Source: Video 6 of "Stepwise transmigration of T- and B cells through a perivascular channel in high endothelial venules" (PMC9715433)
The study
The authors use intravital confocal microscopy of the surgically exposed popliteal lymph node in anaesthetised mice to follow lymphocytes at high endothelial venules (HEVs), whose wall consists mainly of endothelial cells and a surrounding sheath of fibroblastic reticular cells (FRCs).

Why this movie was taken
It is part of the description of where B cells cross the venule wall. GFP-expressing B cells (green) were injected intravenously into an actin-DsRed mouse, in which HEV endothelial cells are brightest (red in the caption, magenta in the frames). Alexa Fluor 647 anti-ER-TR7 antibody, injected into the footpad 12 h earlier, marks FRCs (blue). Three linked views are shown: XY (top left), ZY (top right) and XZ (bottom left), with white crosshairs; the grey panel carries the colour key and a B cell number. Lumen and parenchyma are labelled in the first frame. Stacks of 22 planes, 2 µm apart, were taken every minute; the printed clock runs from 20 to 57 min. Some movie frames are repeats. Scale bar 10 µm.

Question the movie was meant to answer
Where is each numbered B cell relative to the endothelial and ER-TR7 layers over time, and how do the positions of different cells compare?

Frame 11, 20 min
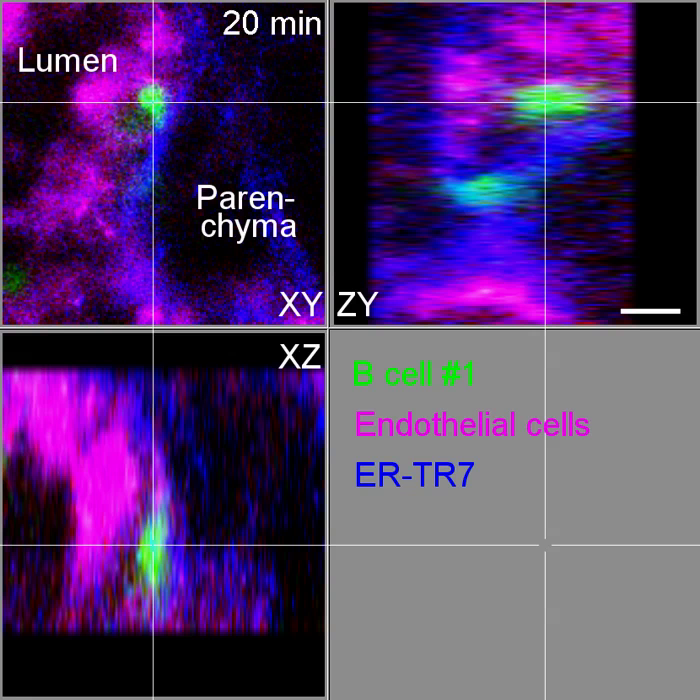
A lymph node recruits naive B cells from blood through high endothelial venules, and this movie asks how those cells negotiate a two-layered wall. In such venules generally, lymphocytes roll on L-selectin ligands, arrest through chemokine-activated integrins and squeeze past the tall endothelial cells. They must then pass a basement membrane and the FRC sheath, whose ER-TR7-positive matrix forms the outer boundary, before entering parenchyma. Crossing is therefore at least two steps, and a cell may pause between them. Following numbered cells in three planes should show where they pause and whether different cells leave the sheath at the same place.

At 20 min, B cell #1 appears to have already passed the endothelium but not the sheath: in XY and XZ it lies against the parenchymal side of the DsRed-bright endothelial cells, with ER-TR7 signal along its outer flank. Its entry from the lumen is not shown. A second GFP-positive cell lies roughly 15 µm away along the wall in ZY, where its signal overlaps ER-TR7, so it is probably within or tightly against the sheath. Axial blur stretches both cells in Z, so their elongation there is not evidence of squeezing, and overlap alone cannot prove that a cell is penetrating the sheath.

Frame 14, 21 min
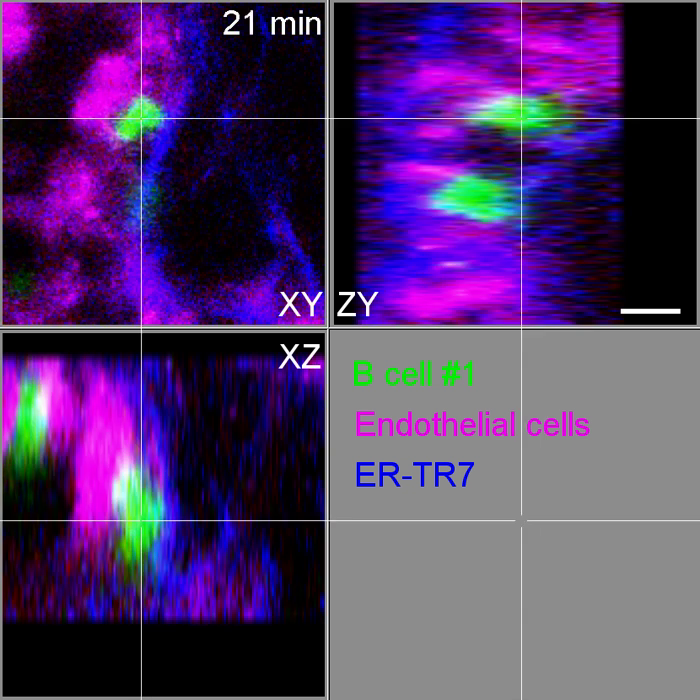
B cell #1 stays in the narrow space between the endothelium and the FRC sheath, and in this minute it crawls along the wall rather than outward. It moves roughly 5 µm, partly along the vessel and partly in depth, and slightly back toward the lumen. Its inner flank now presses on a DsRed-bright endothelial cell, where the signals overlap, while a continuous ER-TR7 line runs along its outer side. The sheath is probably resisting passage while the cell probes for a way through, though one step cannot distinguish searching from random movement.

The ZY section has followed cell #1 about 2 µm inward, and in it the second B cell shows a bright GFP body with ER-TR7 mainly at its edge. My earlier reading that it lay within the sheath is weakened; it may lie just beneath it. A third B cell now appears in XZ beside endothelium near the lumen, but the shifted section may simply have revealed it.

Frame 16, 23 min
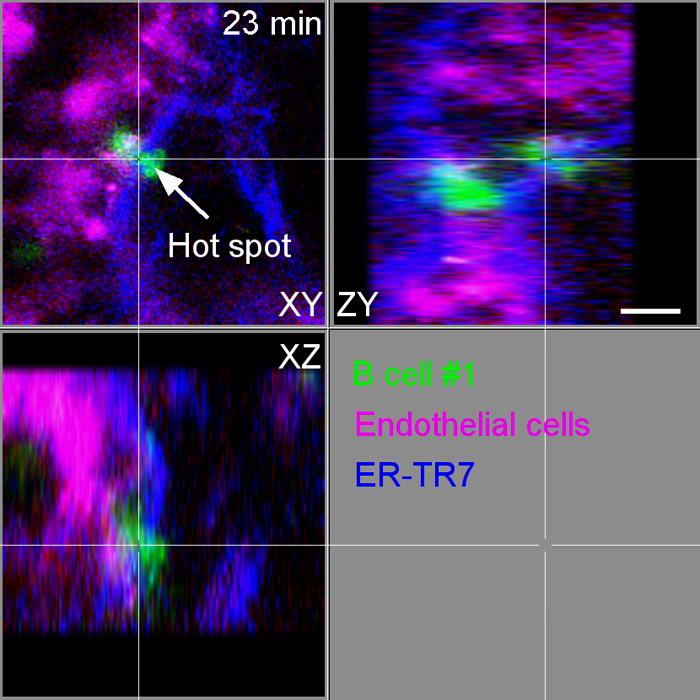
B cell #1 has stopped crawling under the sheath and begun to push through it. By 22 min it had moved about 5 µm further along the wall as a compact body, with ER-TR7 still along its outer side. By 23 min it has barely advanced along the vessel but has changed shape. In XY a narrow waist now joins an inner lobe, overlapping DsRed endothelial signal, to an outer lobe in a break in the ER-TR7 line, facing parenchyma. XZ agrees: GFP reaches outward just beyond the end of the ER-TR7 band.

This fits the searching I suggested earlier, followed by quick entry once a permissive site was met. The cell is probably pushing its front out by actin assembly and squeezing its nucleus through by myosin contraction. Whether the gap already existed or the cell opened it is unclear. The authors label the site "Hot spot", but one crossing cannot show preferred use; later cells must exit here too. The second B cell stays beneath or against the sheath nearby.

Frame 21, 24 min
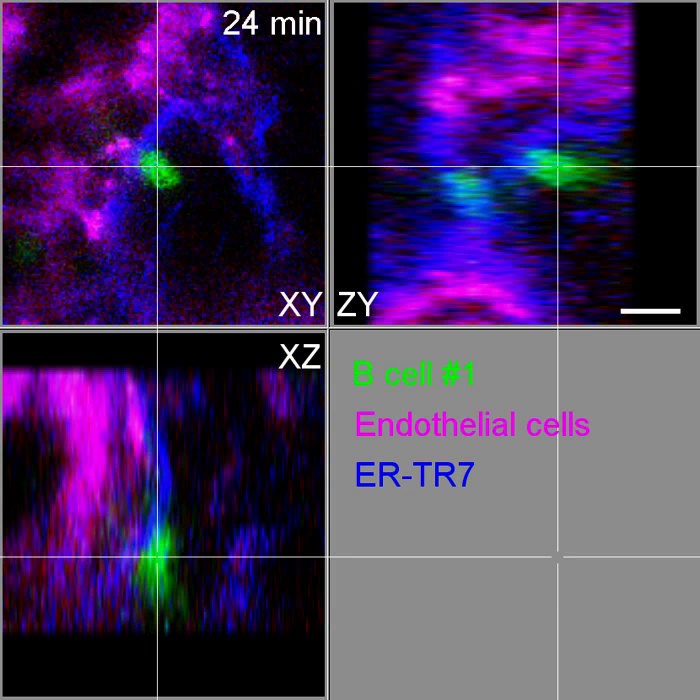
B cell #1 has brought most or all of its body through the sheath within about a minute of forming the waist. In XY the inner lobe and waist are gone, and the cell is a compact oval on the parenchymal side of the ER-TR7 line. It no longer overlaps DsRed endothelial signal, but its rear still touches ER-TR7 at the exit site. XZ is less decisive, since the cell sits at the end of the ER-TR7 band, nearly in line with it, so full detachment is not yet shown.

The rounding up supports a brief squeeze through a narrow opening: once the nucleus, the stiffest part, has passed, rear contraction probably pulls the rest through quickly. The cell spent at least two minutes under the sheath before this, so finding an exit may take longer than using it.

The second B cell looks dimmer and overlaps ER-TR7 in ZY, but that section now lies about 3 µm further outward, probably grazing its outer edge. It need not have moved.

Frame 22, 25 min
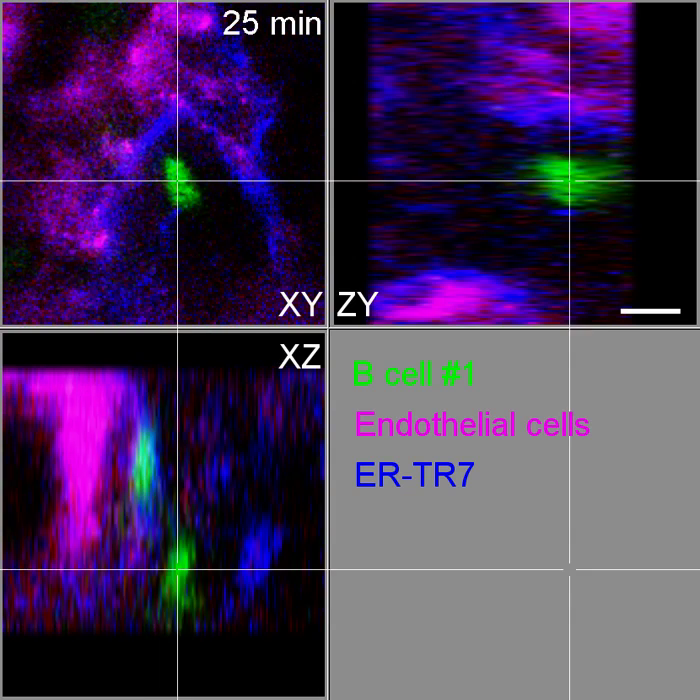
B cell #1 has now left the venule wall and begun migrating into the parenchyma. In XY a dark gap separates its rear from the ER-TR7 line, and ZY and XZ agree that it is clear of the sheath, settling the detachment left open at 24 min. It moved roughly 5 µm in this minute, about as fast as when it crawled beneath the sheath, and is slightly elongated, as expected of a polarised, crawling cell. A faint ER-TR7 strand lies near its outer end. In lymph nodes generally, B cells crawl along FRC fibres, so it may be about to engage one, but contact is not established.

The sheath line looks more continuous behind it, but this plane is about 2 µm deeper, so the exit need not have closed.

The second B cell left ZY only because that section moved outward. XZ now cuts through it, outside the endothelium and overlapping the ER-TR7 band, so it probably remains held at the sheath.

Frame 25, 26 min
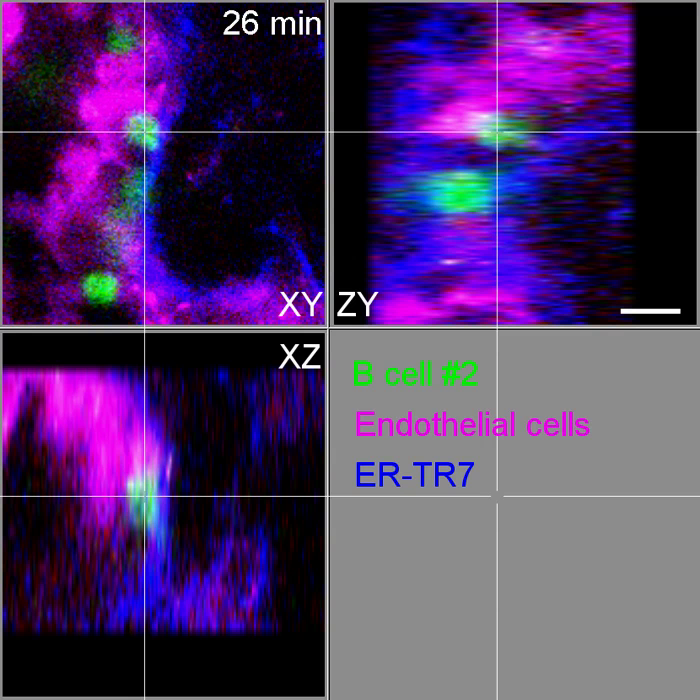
B cell #1 kept migrating into the parenchyma until it neared the deep edge of the imaged volume at 27 min. It moved about 3 µm, then 6 µm, while changing shape, as an actively crawling cell would. ER-TR7 signal lay against its side, making contact with an FRC fibre more likely, though still not proven.

The movie then returns to 26 min to follow B cell #2, roughly 19 µm from cell #1, which is already in the parenchyma. Cell #2 is compact and has probably crossed the endothelium but not the sheath: in XY and XZ it sits between DsRed-bright endothelial cells, whose signal it partly overlaps, and an outer ER-TR7 line. This is the layer in which cell #1 crawled, though at a shallower point, supporting a holding step beneath the sheath.

The second B cell seen since 20 min is not #2 but the bright cell about 10 µm along the wall in ZY. It still overlaps ER-TR7 and has stayed within about 5 µm of its first position for six minutes, so it is being held at the sheath while others move. Several B cells thus occupy the wall together, so where #2 exits will test the hot spot.

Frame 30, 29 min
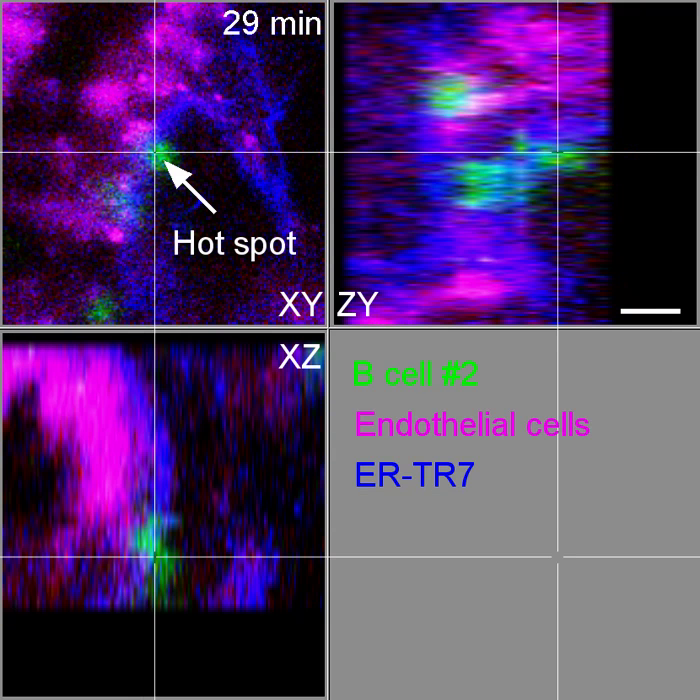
B cell #2 has crawled beneath the FRC sheath to the site the authors call "Hot spot" and has begun to pass through it, as cell #1 did. It moved about 3 µm along the wall by 27 min, then about 10 µm deeper by 29 min. Its GFP looks about 12 µm long in XY at 27 min, but ZY shows the neighbouring B cell pressed against its end, so two cells are packed in line under one ER-TR7 line rather than one cell being clearly stretched. At 28 min #2 itself is about 7–8 µm long.

At 29 min GFP lies at the parenchymal edge of ER-TR7 signal in XY. XZ shows an inner lobe overlapping the end of the sheath band joined to an outer, deeper one, so the cell is probably mid-passage.

Allowing for a small shift of the whole wall, this crossing lies about 1 µm from cell #1's in the image plane and about 2 µm deeper. That supports shared use, perhaps of a pre-existing or persisting gap, though two cells cannot exclude chance. The neighbour touched #2 yet remains in the wall, so proximity alone does not guarantee exit. Another B cell overlaps endothelium a few micrometres toward the lumen at 27–28 min, probably at an earlier step.

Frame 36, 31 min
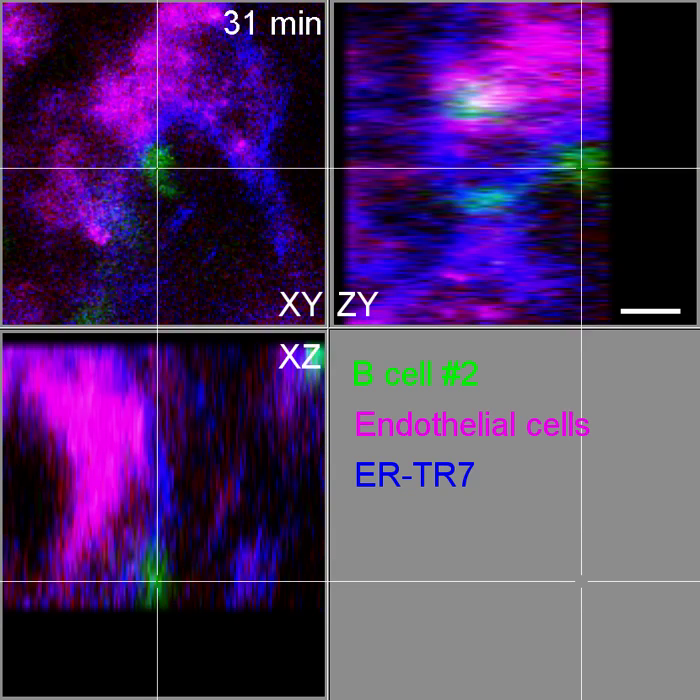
B cell #2 has brought most or all of its body through the FRC sheath, then slowed just outside it. By 30 min the lobe overlapping the ER-TR7 band in XZ was gone, and the cell was a compact body on the parenchymal side in XY, having moved about 4 µm, along the vessel and deeper. As with cell #1, the two-lobed stage resolved within one imaging interval. Its approach beneath the sheath was not slower in micrometres per minute, so what takes time is probably reaching the exit.

By 31 min the cell has lengthened to about 8 µm, with a dimmer end pointing into parenchyma, but its centre has moved only about 2 µm, and its other end still lies near ER-TR7. It is probably repolarising to crawl away. Full detachment is unproven, because the cell is near the deep edge of the volume and may be partly cut off.

The neighbour is still in the wall. Judged by position, it is the B cell seen there at 20 min and has stayed within roughly 5 µm for eleven minutes, so some cells wait far longer than #1 or #2 were seen to. Lymphocytes in other lymph-node venules likewise stay many minutes in pockets outside the endothelium (PMC6581778). In ZY, a thin GFP and ER-TR7 link joins #2 to the neighbour at 30 min. It could be #2's trailing rear or the neighbour extending toward the same exit.

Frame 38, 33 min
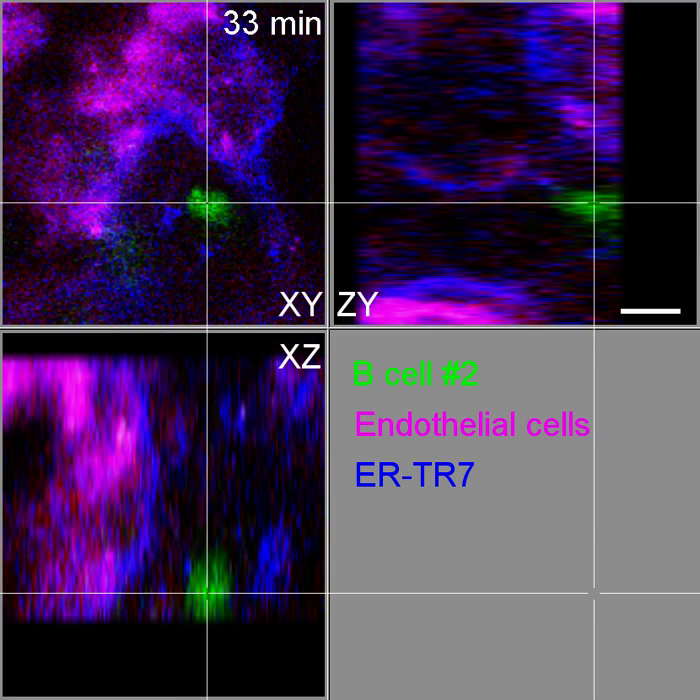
B cell #2 has now detached from the venule wall and entered the parenchyma, settling what was open at 31 min. At 32 min it stretched to about 11 µm in XY, its front in parenchyma and its rear still near the ER-TR7 sheath. By 33 min it was a compact body at and just beyond where its front had been, with dark space between it and the sheath in XY and XZ. Its centre moved only about 3 µm in the first minute but 8–9 µm in the second, so its front probably extended first and myosin contraction then pulled in the rear. In ZY, a thin ER-TR7 strand reaches its edge, perhaps an FRC fibre guiding it.

At 32 min, XZ reveals another B cell partly overlapping DsRed-bright endothelium, inside the sheath. The neighbour held since 20 min overlapped ER-TR7 rather than endothelium and lay further outward, so this is more likely the B cell seen against the endothelium at 27–28 min, which would be crossing or just past the endothelial layer. The thin link at 30 min is no longer seen in ZY, but the section moved outward with #2, so its origin remains uncertain.

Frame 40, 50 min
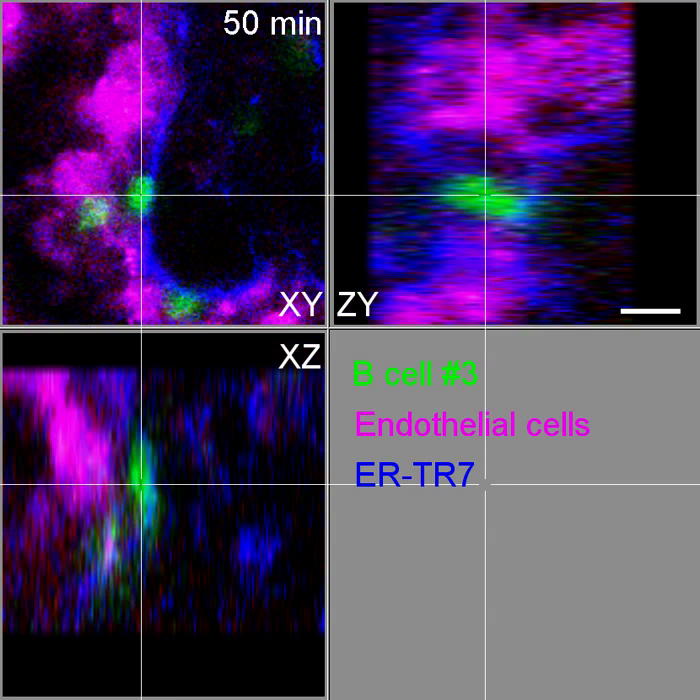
B cell #2 slows at 34 min: it moves only about 3 µm and lengthens sideways as it meets the deep edge of the imaged volume, which limits further tracking. Meanwhile XZ shows a bright B cell between the DsRed-bright endothelium and the ER-TR7 band. It is probably the cell that overlapped endothelium at 32 min. It now overlaps DsRed less and lies about 3 µm further outward, so it may just have finished the endothelial step, although the two sections cut the wall at slightly different places.

The movie then jumps to 50 min and B cell #3, which is in the same holding position. It lies against the sheath's inner side, flattened along it in XY, with little DsRed overlap but ER-TR7 along its outer flank. Its deeper end overlaps ER-TR7 in ZY and XZ, perhaps as it probes the sheath, although axial blur could mix the signals. It could be one of the cells seen earlier in the wall, but the 16-minute gap prevents tracing it.

Another B cell strongly overlaps the endothelial signal a few micrometres toward the lumen, so it is probably at an earlier step. Cell #3 has not yet exited, so it cannot yet test the hot spot.

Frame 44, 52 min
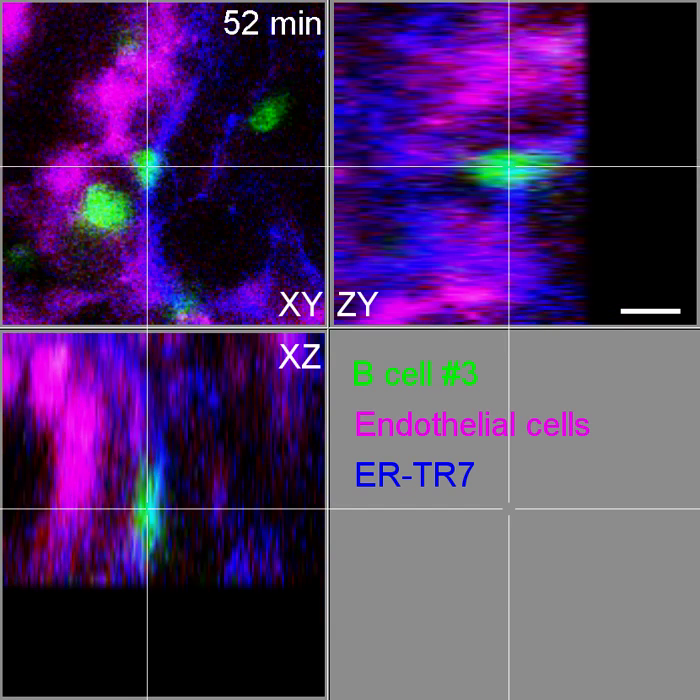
B cell #3 creeps beneath the FRC sheath and presses more closely against it, but has not clearly crossed. Relative to the wall, it moved roughly 5 µm in the first minute, along the vessel and deeper, then only about 2 µm along the vessel. By 52 min its outer half overlaps ER-TR7 in XY and XZ, while its inner side remains separated from the DsRed-bright endothelium in XZ. No outer lobe or waist has formed, so this is probably closer contact or the start of insertion, slower than the push cells #1 and #2 made. Its axial elongation is partly blur.

The neighbour nearer the lumen changes from a crescent to a rounded body about 8 µm wide, nestled among endothelial cells. It is probably adjusting to that confined pocket; its apparent growth since 50 min largely reflects the deeper section. It has not reached the sheath. Another B cell lies in the parenchyma, but its exit was not seen.

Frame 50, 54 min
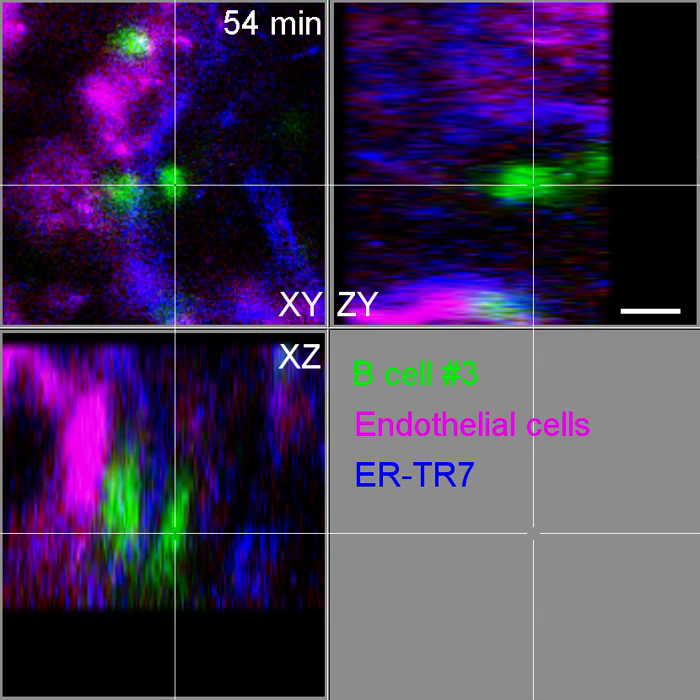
B cell #3 has crossed the FRC sheath and now lies in the parenchyma. At 53 min it was about 6 µm deeper, at the site the authors label "Hot spot". There its GFP formed a small part overlapping ER-TR7 and a dim outer part facing parenchyma, so it was probably mid-passage, although the volume's deep edge lies close below. By 54 min it had moved roughly 6 µm, outward and along the vessel, and become a compact body in XY, with a dark gap from the ER-TR7 line. Minutes beneath the sheath followed by exit within a minute or two resembles cells #1 and #2. Fainter GFP runs deeper in ZY and XZ, back toward the exit site, so it could be a trailing rear, blur or another cell following.

Allowing for the small shift of the wall, this crossing lies within about 1 µm of cell #1's, half an hour later and at the same depth. Three exits this close strengthen shared use of a persistent or reopened gap, although the authors chose which cells to follow.

The neighbour has shifted about 4–5 µm outward from its endothelial pocket. In XZ it now lies outside the DsRed-bright endothelium, and in XY it touches ER-TR7, so it has probably reached the holding position behind #3.

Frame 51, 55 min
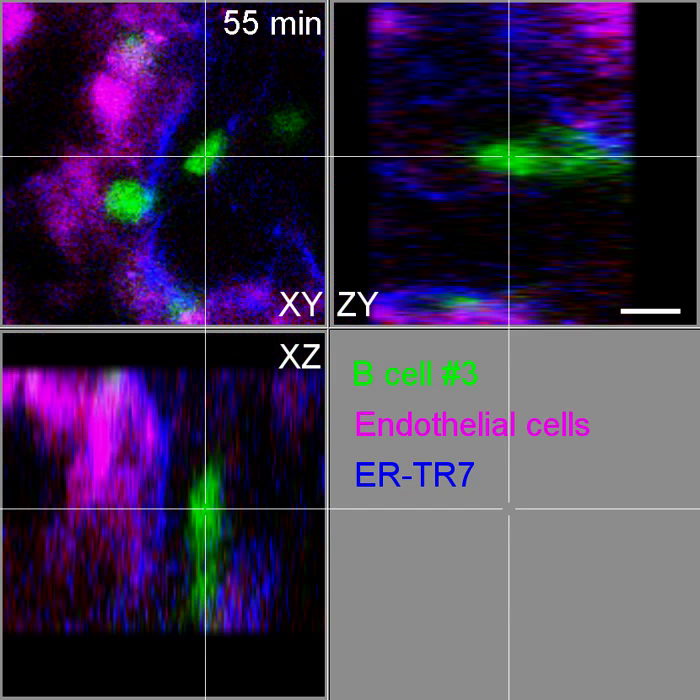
B cell #3 is migrating away from the venule, so its exit is complete. It moved about 8 µm in this minute, outward and along the vessel, and roughly 4 µm back up in depth, where #1 and #2 headed deeper after exit. In XZ, dark space now separates it from a continuous ER-TR7 band. In XY, it has stretched obliquely to about 8 µm, roughly along its path, as expected of a polarised, crawling cell. A thin ER-TR7 strand lies just beyond its outer end, so an FRC fibre may be guiding it, but contact is unproven. The fainter GFP beneath it runs beside more ER-TR7, and the whole profile now spans about 27 µm in depth. Single B cells in this movie mostly span 15–18 µm, so axial blur alone is unlikely; a trailing process or a second cell beneath #3 fits better.

The neighbour remains inside the sheath, a rounded body with ER-TR7 overlapping its outer edge. Its brighter, larger profile mainly reflects the shallower section. It shows no waist or outer lobe, so it is probably being held there, as #3 was.

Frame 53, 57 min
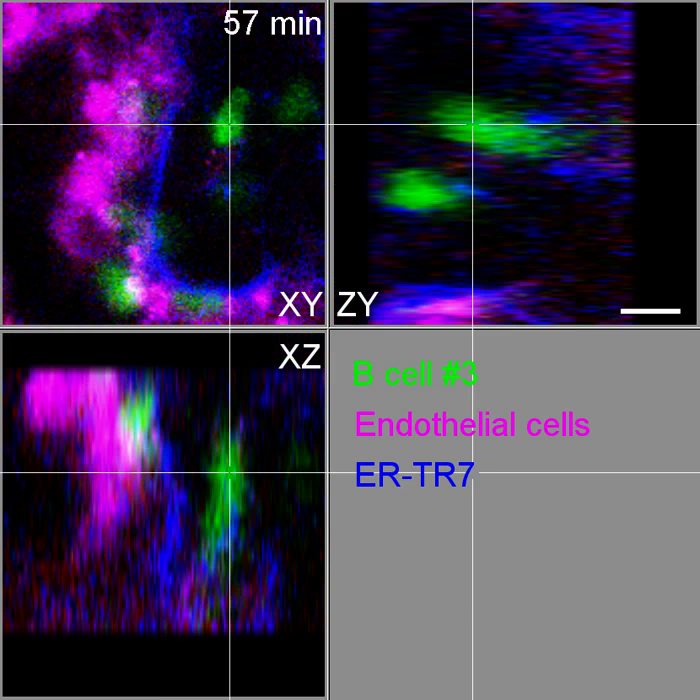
B cell #3 keeps migrating in the parenchyma, now more along the venule than away from it. Over two minutes it moves about 7 µm in XY and ends roughly 6 µm shallower, rising about 8 µm by 56 min and then dropping back slightly. It rounds up at 56 min, then stretches to about 10 µm along its path; lymphocytes in lymph nodes often round up before extending in a new direction (PMC6581778).

Its deeper GFP extension leans back toward the wall in XZ, with ER-TR7 alongside. The whole profile spans about 30 µm in depth at 56 min and about 22 µm at 57 min, against about 15 µm for another parenchymal B cell beside it, so blur is not enough to explain it. The shortening fits a trailing process being drawn in, perhaps along an FRC fibre, though a second cell beneath remains possible.

In XZ, another B cell lies between endothelium and sheath, partly overlapping DsRed. Faint GFP straddles the ER-TR7 line near #3's former neighbour, but the section is too shallow to show crossing. Three cells thus paused beneath the sheath, left at the labelled site, then diverged, suggesting a shared exit without a shared onward route.

